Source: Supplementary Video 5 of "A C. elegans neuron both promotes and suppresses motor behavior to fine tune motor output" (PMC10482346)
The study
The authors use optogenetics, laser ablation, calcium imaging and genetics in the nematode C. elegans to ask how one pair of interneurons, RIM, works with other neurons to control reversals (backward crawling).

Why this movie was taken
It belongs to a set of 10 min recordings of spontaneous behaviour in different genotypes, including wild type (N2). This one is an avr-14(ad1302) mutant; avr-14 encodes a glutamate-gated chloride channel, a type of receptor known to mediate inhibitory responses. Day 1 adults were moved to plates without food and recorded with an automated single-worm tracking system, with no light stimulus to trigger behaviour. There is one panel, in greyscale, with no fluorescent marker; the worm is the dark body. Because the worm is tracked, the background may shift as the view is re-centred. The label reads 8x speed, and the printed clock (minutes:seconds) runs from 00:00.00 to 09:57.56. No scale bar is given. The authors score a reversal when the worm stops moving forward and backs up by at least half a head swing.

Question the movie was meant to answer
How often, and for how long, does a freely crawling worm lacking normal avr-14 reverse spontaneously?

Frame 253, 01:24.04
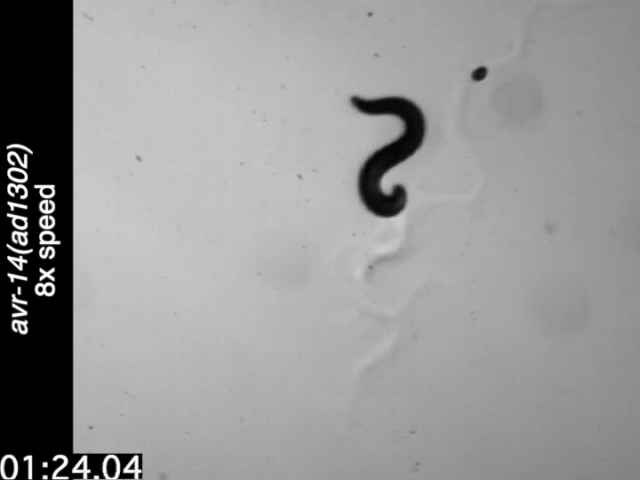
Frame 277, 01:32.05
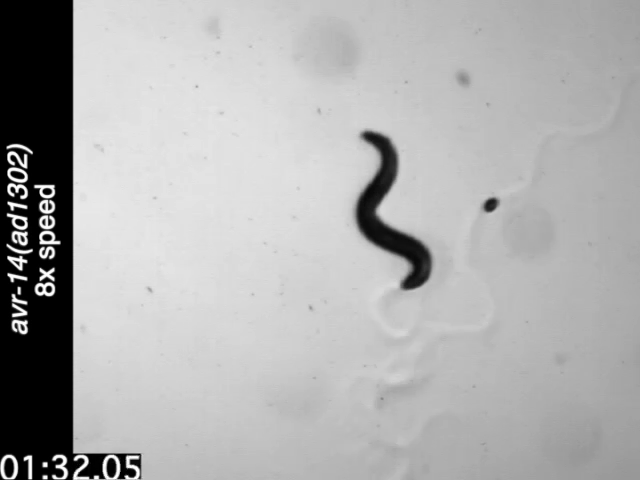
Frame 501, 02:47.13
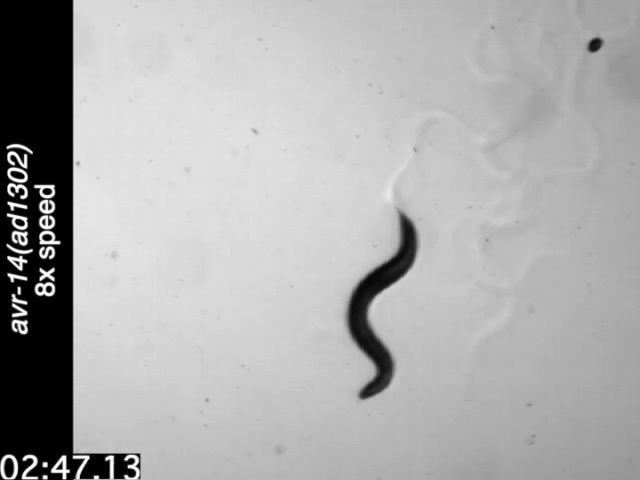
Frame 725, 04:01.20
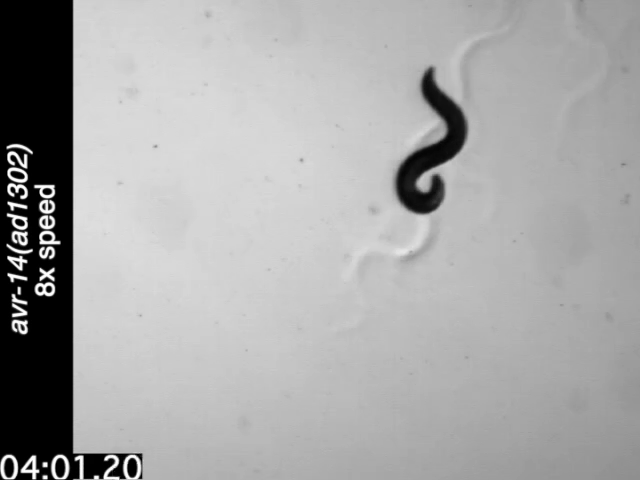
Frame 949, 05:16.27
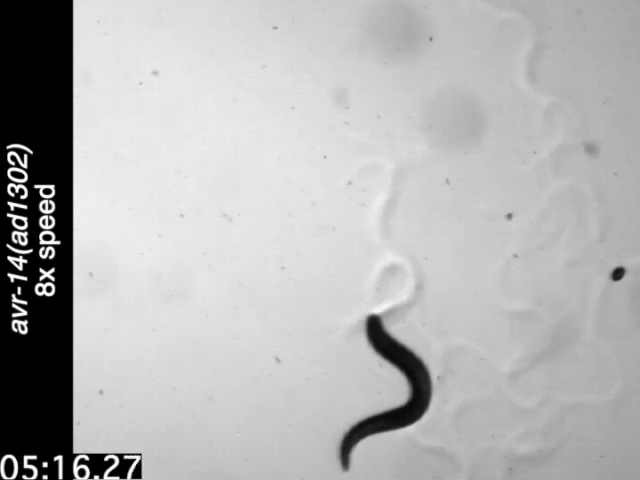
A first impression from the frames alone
The mutant starts closed ventral loops, then undoes them by backing out. Seen: the head touches or crosses the body, then withdraws as the whole body backs. At 05:16 the worm lies behind an empty closed ring of groove that records the abandoned loop. Established: an omega turn normally ends a reversal, with the head sliding past and forward crawling resuming. Inference: backing drive (AVA, probably with RIM) may persist or restart after turning neurons have bent the head, so the usual reversal-turn-forward sequence runs in the wrong order. Glutamate-gated chloride channels could normally silence reversal neurons once a turn begins. My notes record at least one such event in N2, so any effect would be on frequency. The fourth event (about 320 s) is less clear because the body is tightly coiled.

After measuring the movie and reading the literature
Worms sometimes back out of half-made turns
A worm lacking the chloride channel AVR-14 backed out of 3 of its 10 closed head-to-body loops, but the one normal worm filmed also did so in 1 of 9, so these films cannot show that the mutation causes it.

The needed tests, blind full-rate scoring of many worms per genotype and imaging of reversal and turning neurons, cannot be run here. The comparison that could be run does not show a mutant effect.

A crawling worm usually reorients by backing up, bending its head round to its body, and sliding forward through the loop. The first reader saw an avr-14 mutant close such loops and back out, and suspected that loss of an inhibitory channel lets backing drive return.

The behaviour is real. With the background registered, the tail shows what the body did. In event A the worm backs, halts about two seconds as the head closes the loop, then backs 0.45 body length. In B and C the tail comes forward as the head crosses, then retreats 0.58 and 0.57 body length; C leaves an empty closed groove. The fourth is a pair of smaller unwindings before a forward exit. So 'restarted' fits B and C, while A is a paused reversal.

I detected closed loops by their enclosed hole and viewed how they ended. Large back-outs: 3 of 10 in avr-14, 1 of 9 in N2, 0 of 11 in RIM::eat-4(RNAi), 0 of 7 in rescue. Smaller reopenings: 2, 1, 3 and 1. The N2 event, at 00:53, retreats 0.71 body length, more than any mutant event, although it resembles A rather than B and C. Against N2, Fisher p is 0.58 for large events and 0.35 for any.

Some numbers lean the other way. Against all three other worms pooled, 3 of 10 against 1 of 27 gives p=0.052, and none of the 27 shows a large forward-then-back event. These loops come from one worm per genotype, so the p values overstate the evidence.

A plain account fits most of this. avr-14 worms reverse more often (Figure 3). About 40 s in closed loops should contain about three reversals by chance; N2's 33 s should contain one or two. That matches. It fits the RNAi worm less well: about 2.4 expected, no large ones seen, three small.

The source paper plots reversal frequency, length and distance (Figures 3, 5 and S4) and does not score how turns end in the text I read. The kind of event is in print: activating AVA makes a worm abort a turn and reverse (PMC10617738).

Seen: undone loops, in this mutant and in wild type. Untested: their neural cause and any role of AVR-14.

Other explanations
1. AVR-14 normally protects a turn from interruption (about 15%). For: 3 of 10 large back-outs against 1 of 27 pooled controls (p=0.052) and 0 of 7 in rescue (p=0.23); B and C have no equally large counterpart; avr-14 is expressed in AVA/AVE and A-type motor neurons. Against: N2 does it (1 of 9, p=0.58), with a back-out of 0.71 body length, larger than any in the mutant; one worm per genotype; RIM::eat-4(RNAi), which removes the glutamate source the paper proposes for AVR-14, gave 0 of 11 large (p=0.09 against avr-14). Other glutamate sources would remain.

2. Head foraging or self-contact without a true turn (about 10% for A-C, likely for several small events). RNAi 1384 and 1423 begin during forward crawling on textured agar; in rescue 184 the head simply lifts off. Against for A-C: the body retreats about half a length. N2 201 could also be a tight head curl during a reversal rather than a turn begun; the same could be said of A.

3. Touch of the head on its own body triggers a new reversal (about 5%, not separable). Against: most contacts in all movies were followed by forward passage.

4. Tracker shift or splice (under 1%): excluded by registration and the groove.

5. Simple persistence of the first reversal: contradicted in B and C by forward tail motion, allowed in A and N2 201.

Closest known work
PMC10617738 (opened by keyword passages) is nearest: turns gate evoked reversals; AVA activation during a turn still evokes reversal, and S4 Video is described as 'a worm aborting a turn and reversing'. S6 shows an abort when RIV/SMB/SAA are inhibited with touch-neuron activation. Same: turn abandoned by backing. Different: light-evoked. What is left as new: unstimulated examples in one avr-14 worm and in N2, including a tail track of forward-then-back motion.

PMC5030097 (opened): posture dynamics of spontaneous omega and delta turns; passages read describe the turn as a return to forward movement, none its abandonment.

Openings only, not opened: PMC7338056 (mutual inhibition and flexible timing of the escape sequence); PMC11460506 (inhibitory acetylcholine receptor in turn gating); PMC8570696 (RIM outputs stabilise reversals and runs); PMC6478929 (glutamate spillover and repetitive reversals).

No paper on avr-14 and turn completion was found.

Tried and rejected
A fixed-threshold hole detector gave dozens of false loops in the RNAi and rescue movies; replaced by a background-scaled one. Every N2, avr-14 and RNAi episode was checked by eye except single-frame edge hits; isolated single-frame rescue hits (796-850 and from 1333) were treated as noise and not viewed one by one. RNAi 499 and 1492 are not loops. N2 was first counted as having only a small event; viewing frame 201 and tracking its tail removed the clean contrast with the mutant. Centroids were replaced by tail tips because head bending moves the centroid. Pooled-control tests point the other way but treat loops of single animals as independent.

